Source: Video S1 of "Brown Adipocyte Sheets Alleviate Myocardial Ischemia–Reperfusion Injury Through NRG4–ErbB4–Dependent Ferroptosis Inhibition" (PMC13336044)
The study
The authors build sheets of rat brown adipocytes on biodegradable PLGA fibre scaffolds, place them on the heart in a rat ischemia–reperfusion model, and test medium conditioned by the sheets on cultured human cardiomyocytes exposed to hypoxia/reoxygenation (H/R: 12 h at 1% oxygen in serum-free, low-glucose medium, then 12 h of reoxygenation).

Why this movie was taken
It is the Control condition of a set of three bright-field videos of cardiomyocyte beating (S1 Control, S2 H/R, S3 H/R plus sheet-conditioned medium). The cells are cardiomyocytes derived from human induced pluripotent stem cells (line 253G1). Single panel, labelled "Control", greyscale, no fluorescent marker. Such recordings were analysed with the ImageJ plugin MUSCLEMOTION for beat frequency, contraction amplitude, and maximum contraction and relaxation velocities. Scale bar 100 µm. Frame interval and real duration are not stated; no clock is printed.

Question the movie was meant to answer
What is the beating activity of cardiomyocytes in the Control condition (its frequency, amplitude, and contraction and relaxation speed), for comparison with the other two conditions?

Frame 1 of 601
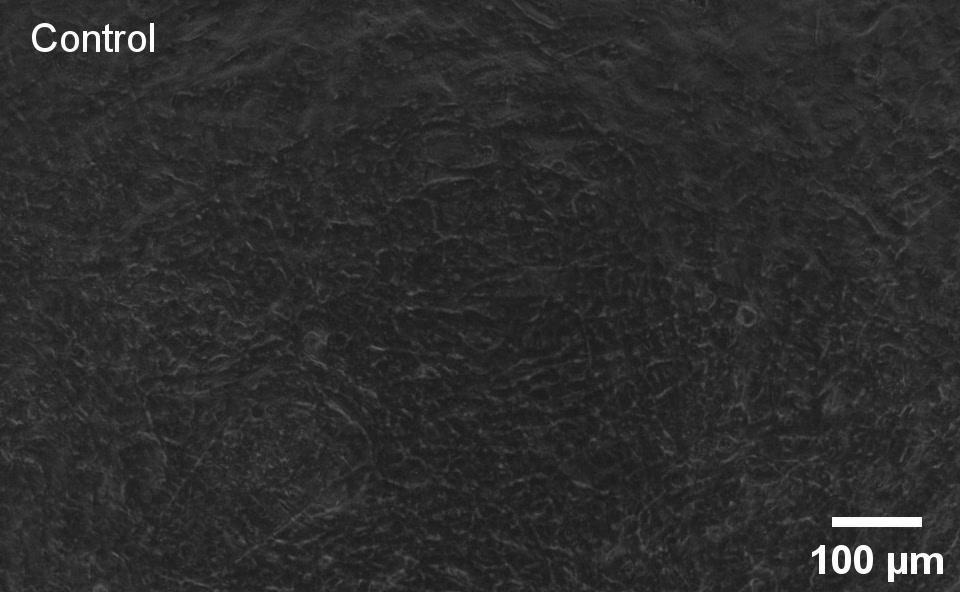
These human iPSC-derived cardiomyocytes form a confluent, continuous layer, the arrangement in which heart muscle cells can beat as one tissue. In such cultures generally, some cells depolarise spontaneously and gap junctions pass the action potential to neighbours. Calcium entering through L-type channels then releases more from the sarcoplasmic reticulum, and troponin lets myosin pull on actin so the sarcomeres shorten. Relaxation follows as SERCA and the sodium–calcium exchanger clear calcium, so contraction and relaxation speeds report partly different machinery, both costly in ATP.

Here the contrast comes only from cell edges and surface relief, and the contours run in locally aligned patches that change direction across the sheet, unlike the long parallel fibres of adult myocardium. Contraction will therefore probably pull along different axes in different places. A few rounded, ring-like profiles could be loosely attached or dying cells, or vesicles, but there are no wide gaps that would suggest extensive cell loss.

This control, presumably spared H/R, sets the baseline for judging how H/R impairs beating and whether the sheet-conditioned medium restores it. A single frame cannot show whether the cells are relaxed or contracted; displacement of these contours in later frames will.

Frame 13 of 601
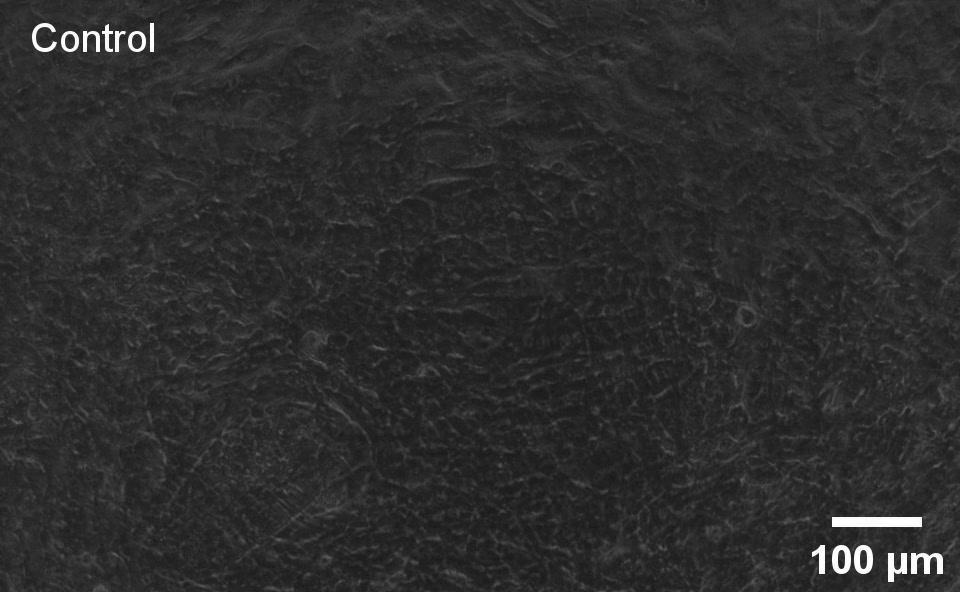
The cardiomyocytes rest for about eight frames and then begin a contraction, which has reached roughly 60% of its full displacement by frame 13. The shift is only micrometres, so cell contours keep their arrangement at first glance, but a patch next to an oval cell outline, on the side away from the isolated ring, has already been drawn about 3 µm toward that outline. Cells elsewhere move in other directions, so this is shortening within the layer and not a shift of the whole field.

An action potential has probably just crossed the sheet, letting calcium enter and trigger more from the sarcoplasmic reticulum, so that troponin frees actin for myosin. Neither voltage nor calcium is visible in bright field.

Cells at opposite ends of the field, about 1 mm apart, start within about two frames of each other. That fits tight coupling through gap junctions, though no conducted wave can be resolved. The first frame therefore shows diastole.

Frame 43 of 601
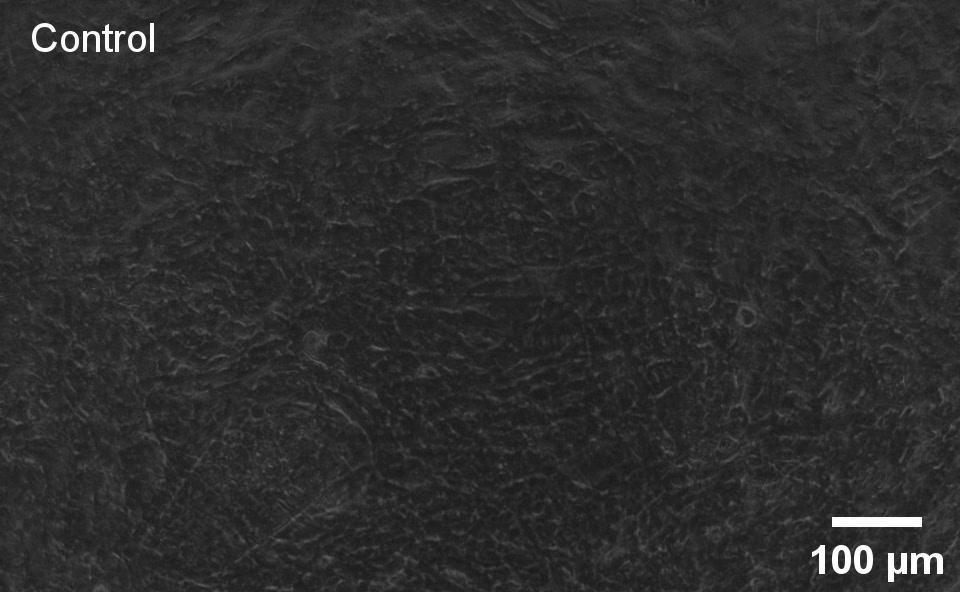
The cardiomyocyte layer completes its first contraction and relaxes through most of it. Shortening peaks at about frame 25, the layer is still above four-fifths of full displacement at frame 35, and by frame 43 about a quarter remains. The patch beside the oval cell outline travels about 6 µm toward it at the peak, shortening the tissue between them by roughly 8%, while tissue on the patch's other flank is stretched by about 3%. Cells shorten and stretch side by side because each pulls along its own axis on attached neighbours.

Contraction is faster than relaxation, with a peak speed nearly twice as high. Calcium release is abrupt, whereas recoil must wait for SERCA and the sodium–calcium exchanger to lower calcium and for myosin to detach. In iPSC-derived cardiomyocytes both the rise and decline of calcium are slower than in adult cells (PMC5808345), which probably contributes to the broad twitch, but calcium is not reported here.

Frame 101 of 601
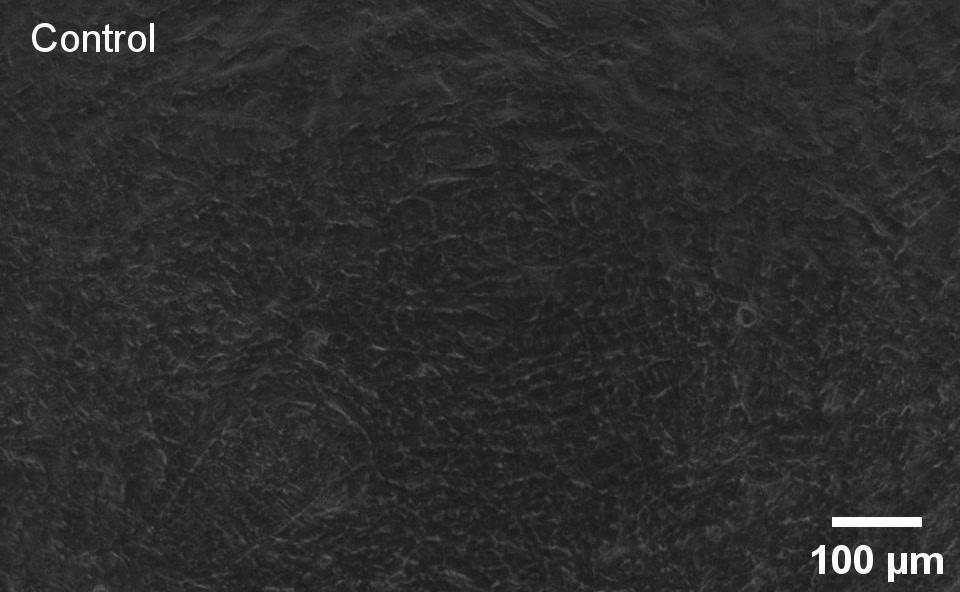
The cardiomyocytes finish relaxing by about frame 60, rest for some 35 frames and then contract again, reaching about three-quarters of full displacement by frame 101. Half of the second rise is passed 87 frames after half of the first, giving a first estimate of the beat interval. The patch beside the oval outline moves along the same path as before, and the angular contours near the paired rounded profiles blur because the cells carrying them move.

During the pause the contours return to within a fraction of a micrometre of their starting places, so recoil is nearly complete and the layer is in true mechanical diastole. Its pacemaker is probably recharging then. In iPSC-derived cells generally, the funny current is too small to do this alone, and spontaneous calcium release driving the sodium–calcium exchanger takes part (PMC5808345). The steep second rise after such a flat baseline fits a triggered, all-or-none event and not a gradual build-up of tension.

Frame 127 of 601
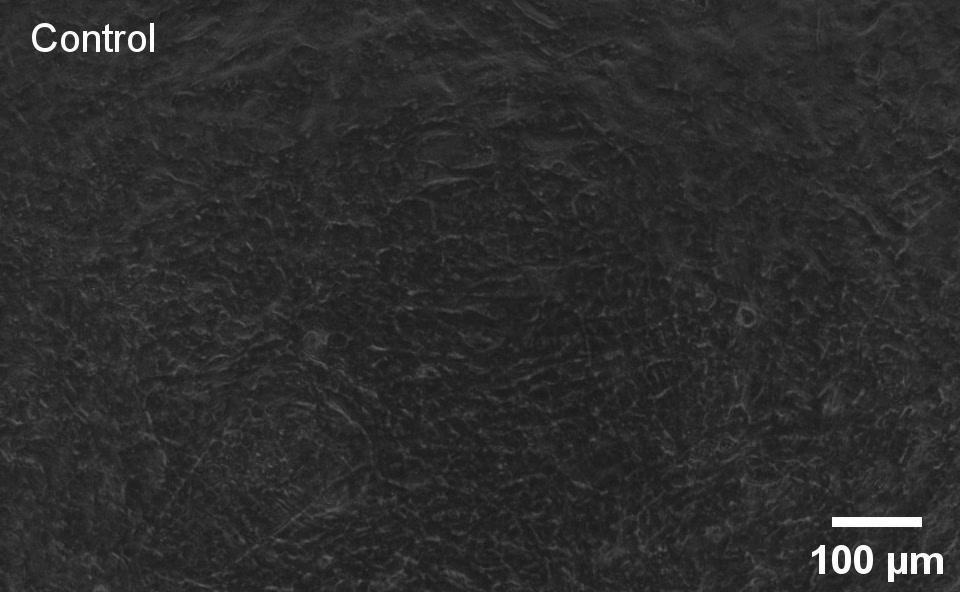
The cardiomyocytes complete the second contraction, peaking at about frame 111, and are well into relaxation by frame 127, when rather more than a third of the displacement remains. Frames 101 and 105 lie on the rise and frames 121 to 127 on the fall of one beat. Its size matches the first: the patch beside the oval outline again travels a little over 6 µm.

Cells just beside the paired rounded profiles, on the side away from the isolated ring, are pulled about 3 µm away from the pair, stretching the tissue between by roughly 5%. The pair and the ring move only about 1 µm each, but they move and return in step with the rest, so these regions are not electrically silent bystanders on this evidence, though passive dragging by neighbours could produce the same motion.

A twitch of constant size suggests that each action potential releases a similar amount of calcium, as expected when stores refill fully between beats.

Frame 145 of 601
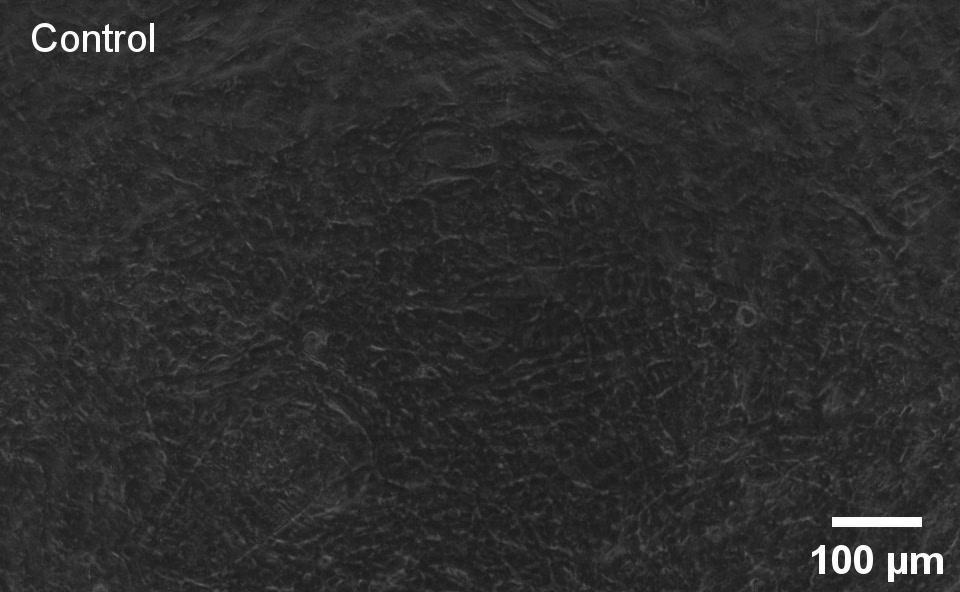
The cardiomyocyte layer completes its relaxation and settles into diastole. From just over a third of peak displacement at frame 127 it falls to a tenth by about frame 134 and to almost nothing by 145, with the remaining shortening roughly halving every four frames. The patch beside the oval outline slides back its last 2 µm, and other contours return with it.

Relaxation that slows as it nears rest is what calcium removal would produce: transport by SERCA and the sodium–calcium exchanger slows as cytosolic calcium falls, and the last attached cross-bridges let go as titin, the cytoskeleton and the stretched neighbours pull the cells back to length. Which of these sets the pace cannot be told from movement alone.

The return to the earlier resting arrangement shows that the deformation was elastic and reversible. That argues against cell migration or detachment as the cause of the displacement.

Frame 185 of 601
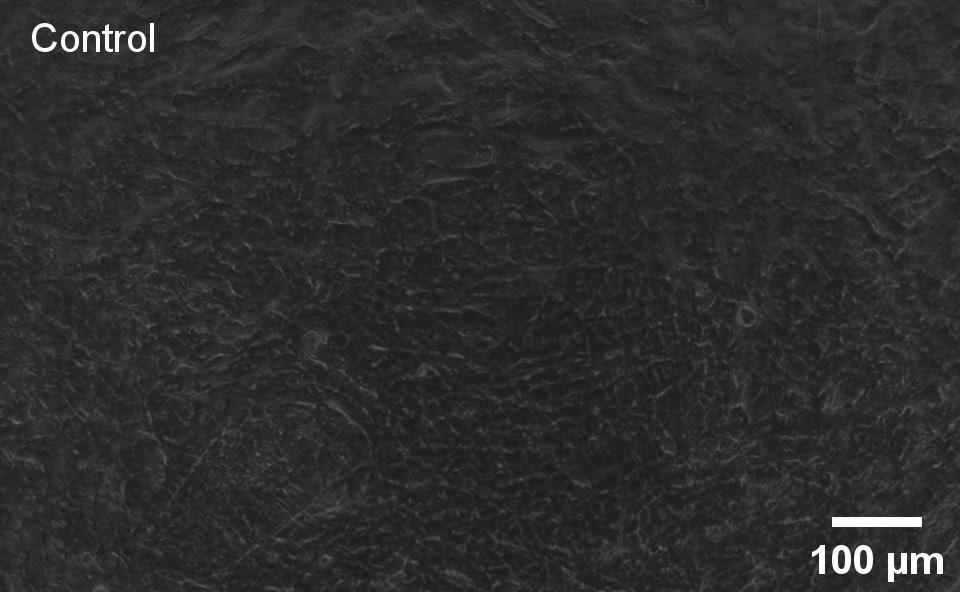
The cardiomyocytes stay in diastole until about frame 180 and then begin a third contraction, which has passed 60% of full displacement by frame 185. The rise is abrupt: the layer is still at its resting arrangement at frame 179, and six frames later the patch beside the oval outline has moved more than 3 µm. The short edges near the paired rounded profiles blur and shift at the same time.

Half of this rise comes 85 frames after the previous one, against 87 frames before, so the beats are evenly spaced. Such regularity points to one dominant pacemaker region capturing the whole layer; competing pacemakers in poorly coupled cells would tend to give irregular or split beats. The pacemaker may lie outside this field.

Through the pause nothing moves, which fits low calcium and few working cross-bridges while the membrane drifts toward its next action potential unseen.

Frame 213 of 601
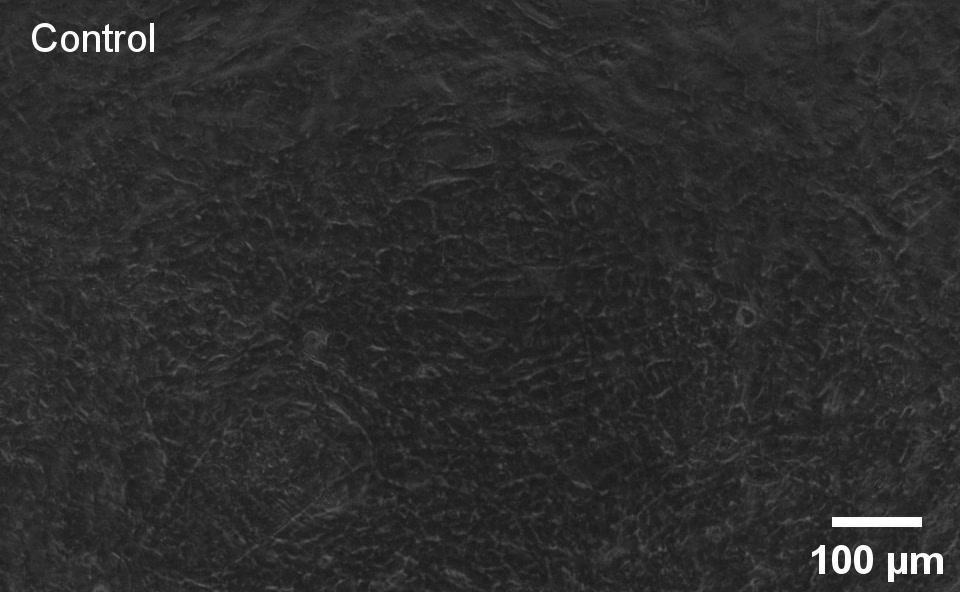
The cardiomyocytes carry the third contraction to its peak at about frame 197 and then relax, with about a third of the displacement left at frame 213. The loss of definition in the forked contour above the paired rounded profiles at 213 belongs to this relaxation, as the cells slide back toward their resting places.

The twitch lasts about 26 frames at half height, as in the previous beat, and the patch beside the oval outline again moves a little over 6 µm. The shortened state is a rounded summit and not a long plateau. Shortening therefore probably ends when calcium starts to fall, with no sign of sustained contracture.

Force cannot be read from this motion. Neighbours pulling along different axes cancel part of each other's shortening, so a typical patch moves only about 1 µm even though the tension it bears could be considerable.

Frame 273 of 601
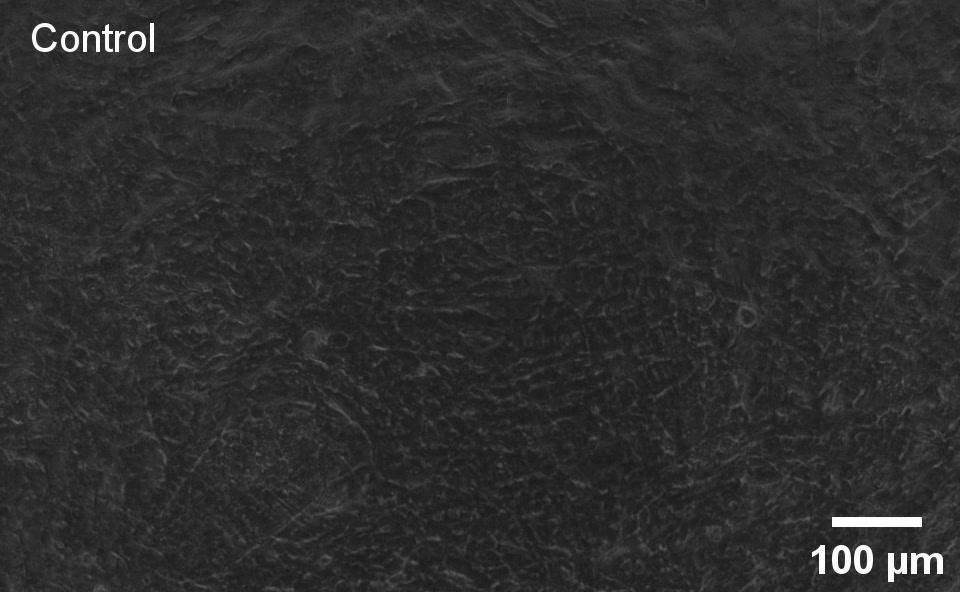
The cardiomyocytes finish relaxing by about frame 225, rest through frame 265 and then start a fourth contraction, which is nearly 80% complete by frame 273. The layer is fully at rest at frame 233, and only one beat begins in this interval. The half-rise comes 86 frames after the last, so three successive intervals differ by no more than about two frames.

About half of each cycle is spent at rest. That pause gives the sarcoplasmic reticulum time to reload and sodium and calcium channels time to recover, which may be why each beat is as large as the last. In the heart, diastole serves filling; here it mainly resets excitability and calcium stores.

The contraction again begins almost together across the field. In other iPSC-cardiomyocyte sheets, excitation spread in one direction while shortening began at several sites (PMC7511828), so near-simultaneous movement here need not reveal the path of the impulse.

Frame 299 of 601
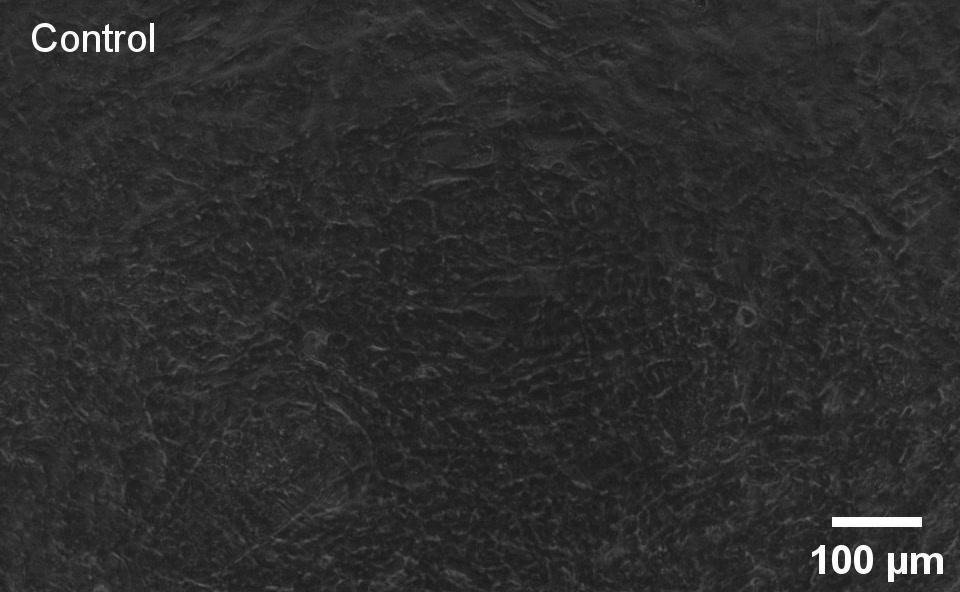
The cardiomyocytes reach the peak of the fourth contraction at about frame 284 and are relaxing by frame 299, when about a third of the displacement remains. The changes from 295 to 299, in which the oval cell outline and short edges near the paired rounded profiles shift, are therefore recoil. The oval outline moves only about 1 µm, toward its resting place, while the more mobile patch beside it slides back several micrometres and the tissue between them lengthens again.

Relaxation is less synchronous than contraction. Different regions pass half-relaxation over about five frames, whereas they pass half-shortening within about two. Excitation starts the cells nearly together, but each then relaxes at a pace set by its own calcium removal and by how hard its neighbours still pull. In other iPSC-cardiomyocyte sheets relaxation also followed a different spatial order from excitation, starting near the centre (PMC7511828). No such single origin is clear here.

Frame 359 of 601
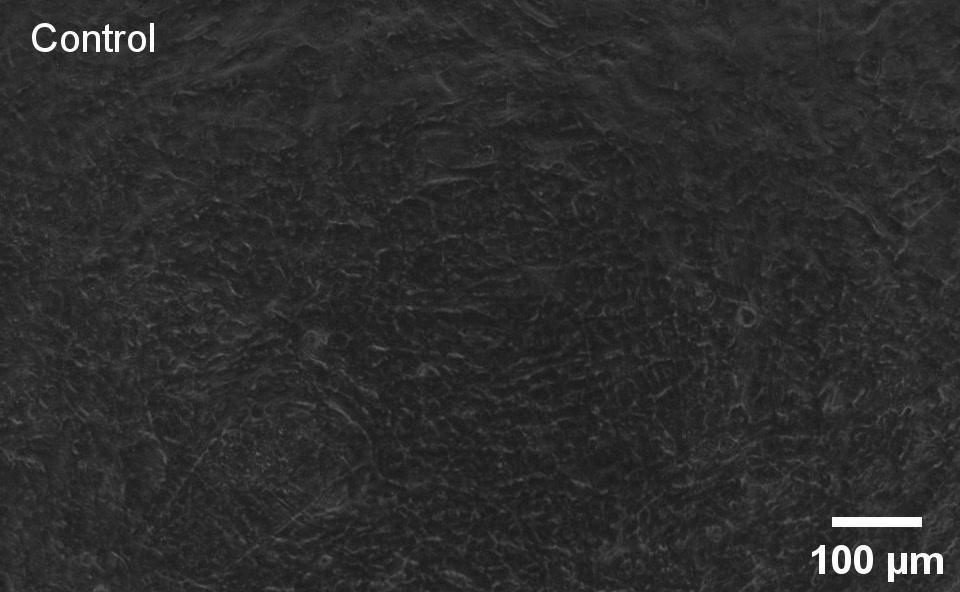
The cardiomyocyte layer finishes relaxing by about frame 315, rests through 351 and then contracts for the fifth time, reaching almost 80% of full displacement by frame 359. At 359 the angular contour below the oval outline and the short edges above the paired rounded profiles have moved because the cells are shortened, with the patch beside the oval outline about 4 µm from its resting place.

The half-rise again follows the last by 86 frames. A rhythm this steady over four intervals means the pacemaker recharges at a nearly constant rate, with no sign of skipped or extra beats. In iPSC-derived cells generally, spontaneous activity depends on calcium released from stores as well as on membrane currents (PMC5808345), so a steady rhythm would also fit stable store refilling.

The layer does not travel as a whole: contours on different sides are drawn in different directions and return together, as expected of attached cells pulling on one another.

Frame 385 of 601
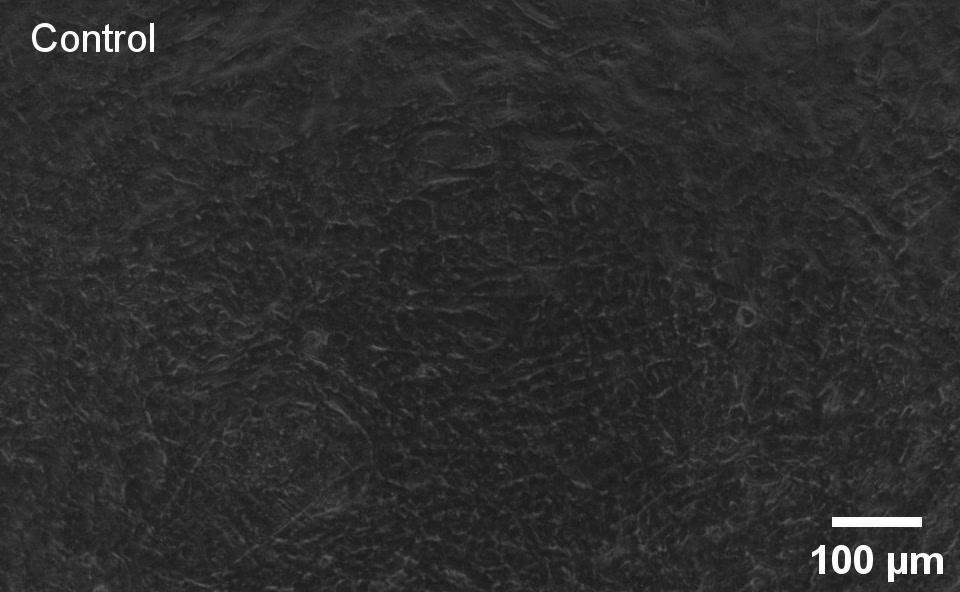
The cardiomyocytes peak in the fifth contraction at about frame 369 and relax through half-height near frame 383, leaving about a third of the displacement at frame 385. The layer is thus strongly shortened for most of this interval, and the changes between 381 and 385 are the fastest part of recoil. The oval outline, the edges beside the paired rounded profiles and the cup-shaped contour between the pair and the ring shift back toward their resting arrangement together.

The cup-shaped contour is probably a cell border or fold that changes its visibility as cells move by about 1 µm, so it need not be a structure made by the beat. The isolated ring also moves by about 1 µm and returns.

Recoil at its fastest remains slower than the rise that preceded it. Calcium removal and cross-bridge detachment therefore probably limit relaxation, although the stiffness of the layer and its attachments also matters.

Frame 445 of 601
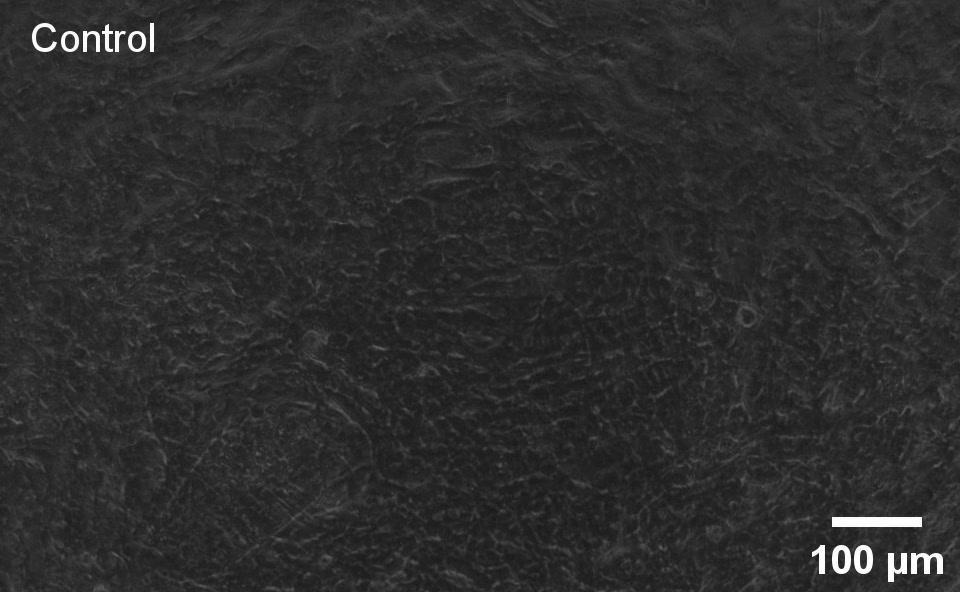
The cardiomyocyte layer completes its relaxation by about frame 400, stays in diastole until about frame 438 and is three-quarters of the way into a sixth contraction at frame 445. The redrawn edges above the paired rounded profiles and the altered oval outline at 445 are the start of this beat, as cells shorten and drag their neighbours: the patch beside the oval outline has moved about 4 µm.

The interval from the previous half-rise is again about 86 frames. The pause between beats is complete, with no small local twitches, so no part of the visible layer fires on its own between beats. That fits well-coupled cells in which the neighbours' resting membranes hold potential early firers in check until the dominant pacemaker discharges, though coupling itself is not seen.

Most of the layer moves by only a micrometre or two. The small travel reflects mutual restraint as well as contractile strength, so it should not be taken as weakness.

